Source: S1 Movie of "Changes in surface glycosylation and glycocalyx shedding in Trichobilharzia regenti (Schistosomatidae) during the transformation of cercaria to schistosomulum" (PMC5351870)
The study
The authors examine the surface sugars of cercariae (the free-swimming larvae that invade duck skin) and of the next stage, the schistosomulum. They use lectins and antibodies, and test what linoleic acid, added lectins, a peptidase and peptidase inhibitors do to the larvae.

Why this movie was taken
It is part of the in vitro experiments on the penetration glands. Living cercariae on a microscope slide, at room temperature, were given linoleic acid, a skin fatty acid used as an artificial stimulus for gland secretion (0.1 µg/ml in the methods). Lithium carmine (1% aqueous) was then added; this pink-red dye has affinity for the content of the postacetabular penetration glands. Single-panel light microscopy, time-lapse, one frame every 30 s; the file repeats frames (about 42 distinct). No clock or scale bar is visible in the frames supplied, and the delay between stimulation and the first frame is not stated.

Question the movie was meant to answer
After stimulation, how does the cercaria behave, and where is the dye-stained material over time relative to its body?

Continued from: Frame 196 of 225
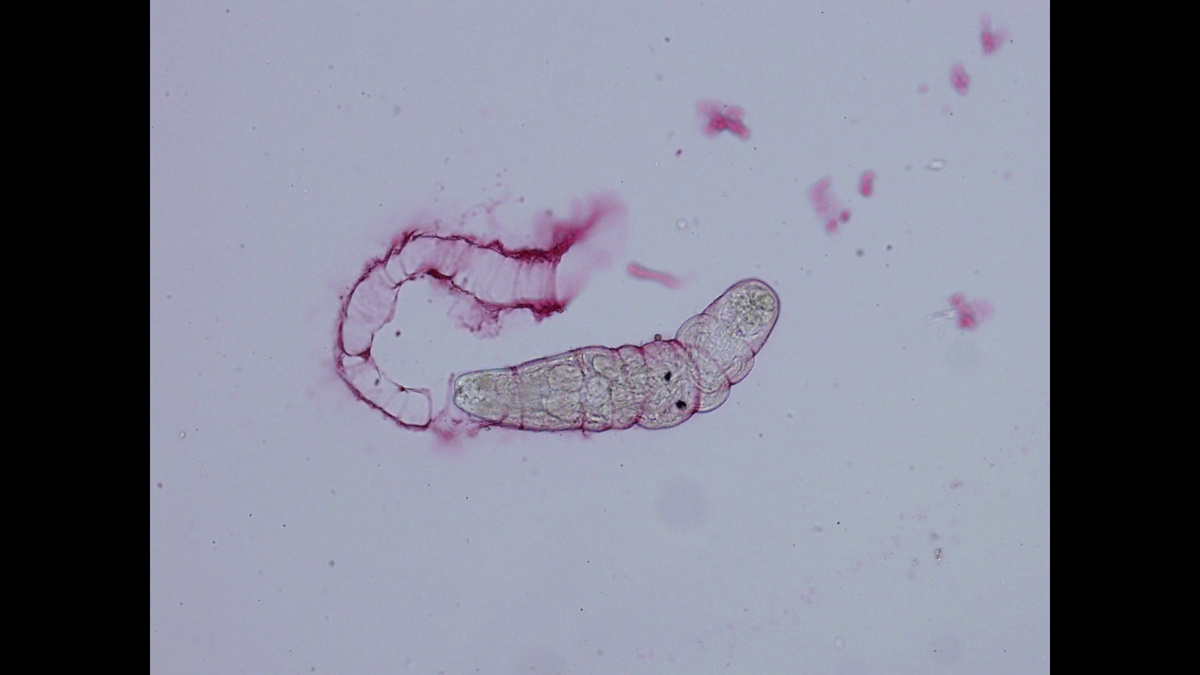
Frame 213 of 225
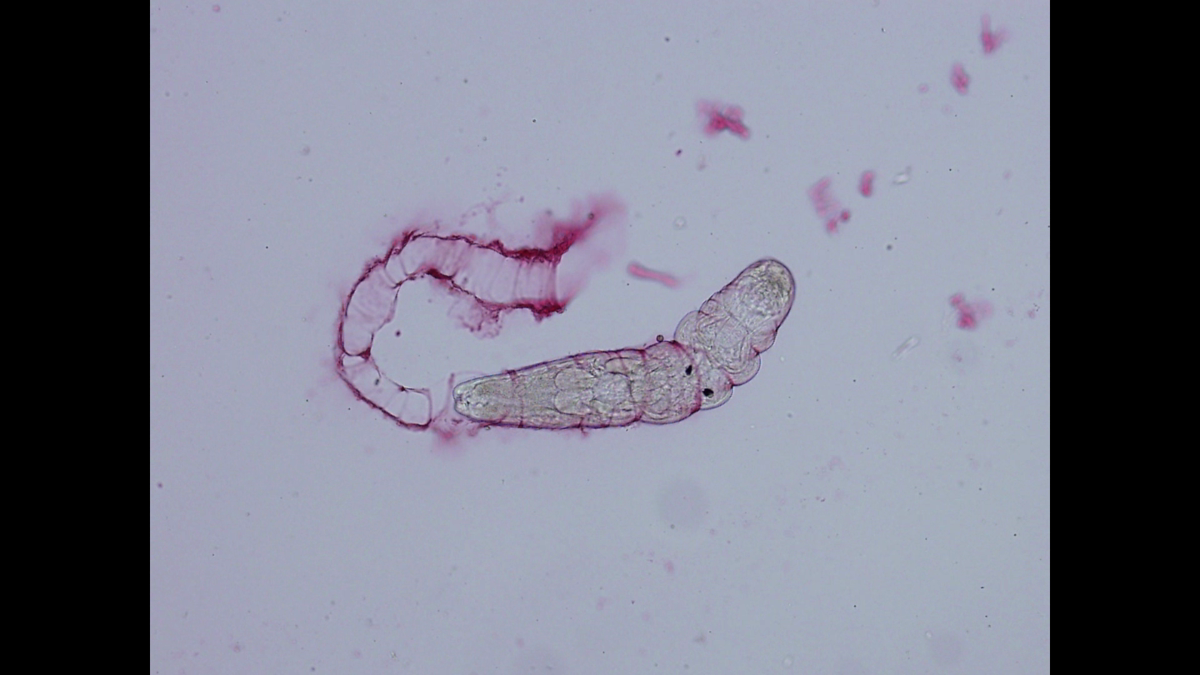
The larva begins another forward step by stretching. The head and eyespots advance by similar amounts, about a fifteenth of the body length, while the hind tip hardly moves. The round granular body behind the eyespots, probably the ventral sucker, also shifts forward, so the hind body is being drawn out and its flanks look smoother. Circular muscle probably lengthens the body here, with the hind end yet to be pulled in.

The eyespots have reached the forward collar, and one has already slipped past it. The collar, the creases behind it and the stained band near the hind tip all keep their places as the internal anatomy moves through them, further supporting a stationary sleeve. The two creases ahead of the collar also hold their positions, and yet another has appeared close behind the head, so the covering has gained one more fold as the head moved on.

The vacated tube keeps its form, suggesting a cohesive gel rather than dispersing fluid, and is now about as long as the body. Together with the part still worn, the fixed covering is about twice the larva's length. It is hard to see how one preformed coat could stretch so far while its landmarks stay still, so material is probably being added at the head end. No plume leaves the head, so the source, gland secretion or shed coat, is not shown.

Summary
In schistosome cercariae, skin fatty acids trigger release from penetration glands opening at the head; muscle drives the body forward. This tailless larva already had carmine-stained material outside it at the start. The file holds only 15 distinct images; at 30 s each it covers about 7 min, counted from the first frame, not from stimulation. By 1.5 min (frame 46) the larva had crawled forward by extending its head and then drawing up its hind end, leaving two stained ropes along its former flanks. By 2.5 min (frame 76) these formed a cross-banded tube the width of the hind body, and the eyespots were squeezed in a fixed groove. From 3.5 to 5.5 min (frames 106–166) the internal anatomy moved through stationary constrictions, with one partial backslide. By 6.5–7 min (frames 196–213) the hind end had left another stretch of tube and the eyespots had reached a forward collar, with new stained folds appearing beyond it. The eyespots travelled about 1.2 body lengths in all. The larva therefore crawls out of an anchored sleeve that it also extends at the front, probably cohesive gland mucus, perhaps mixed with shed glycocalyx.

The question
The movie answers partly. Behaviour and dye position are clear: the larva stays motile, bending, lengthening and shortening as it advances. Stained material lies outside it as a thin coat and as a tube left behind (frames 46, 76, 166, 213). The tube stays put and keeps its form while the larva moves on. Some release preceded the first frame, but the fixed covering ends about two body lengths long and reaches ground the larva had not entered at the start, so coat was probably still being added at the head end. The source is not shown: no plume left the head, and flow from head to hind end was never seen. The vacated ropes and film also stained steadily deeper while a loose streak did not change, so dye uptake continued and colour alone does not measure secretion. One larva without an unstimulated control cannot show that linoleic acid caused this.

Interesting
1. The sleeve has repeated cross-bands, and two remained where stained folds had ringed the hind body (frames 166–196). At the front, one new fixed fold appeared with each of the last three images, spaced at about a tenth of a body length, similar to the head's advance. Folding is likely, and one band per stride plausible but rests on few strides; faster frame rates, with and without a muscle relaxant, would test it.

2. Fixed constrictions visibly squeeze the eyespots and gland region (frames 76–213). The coat may resist stretch and give the muscles purchase. Resistance is moderately likely, traction a guess; tracking beads on sleeve and tegument, then softening the sleeve enzymatically, would test both.

3. The large clear cells behind the sucker look unstained, as does most of the nearby tail, despite the strongly stained sleeve. They may be postacetabular glands that are emptied or inaccessible to dye, or the rear circumacetabular pair, which also reaches behind the sucker (PMC3171358) and need not bind carmine. The bare tail argues weakly against general surface binding. Confidence is low, since the tail's owner is unknown; pre-staining glands before stimulation and separately labelling glycocalyx would distinguish the sources.

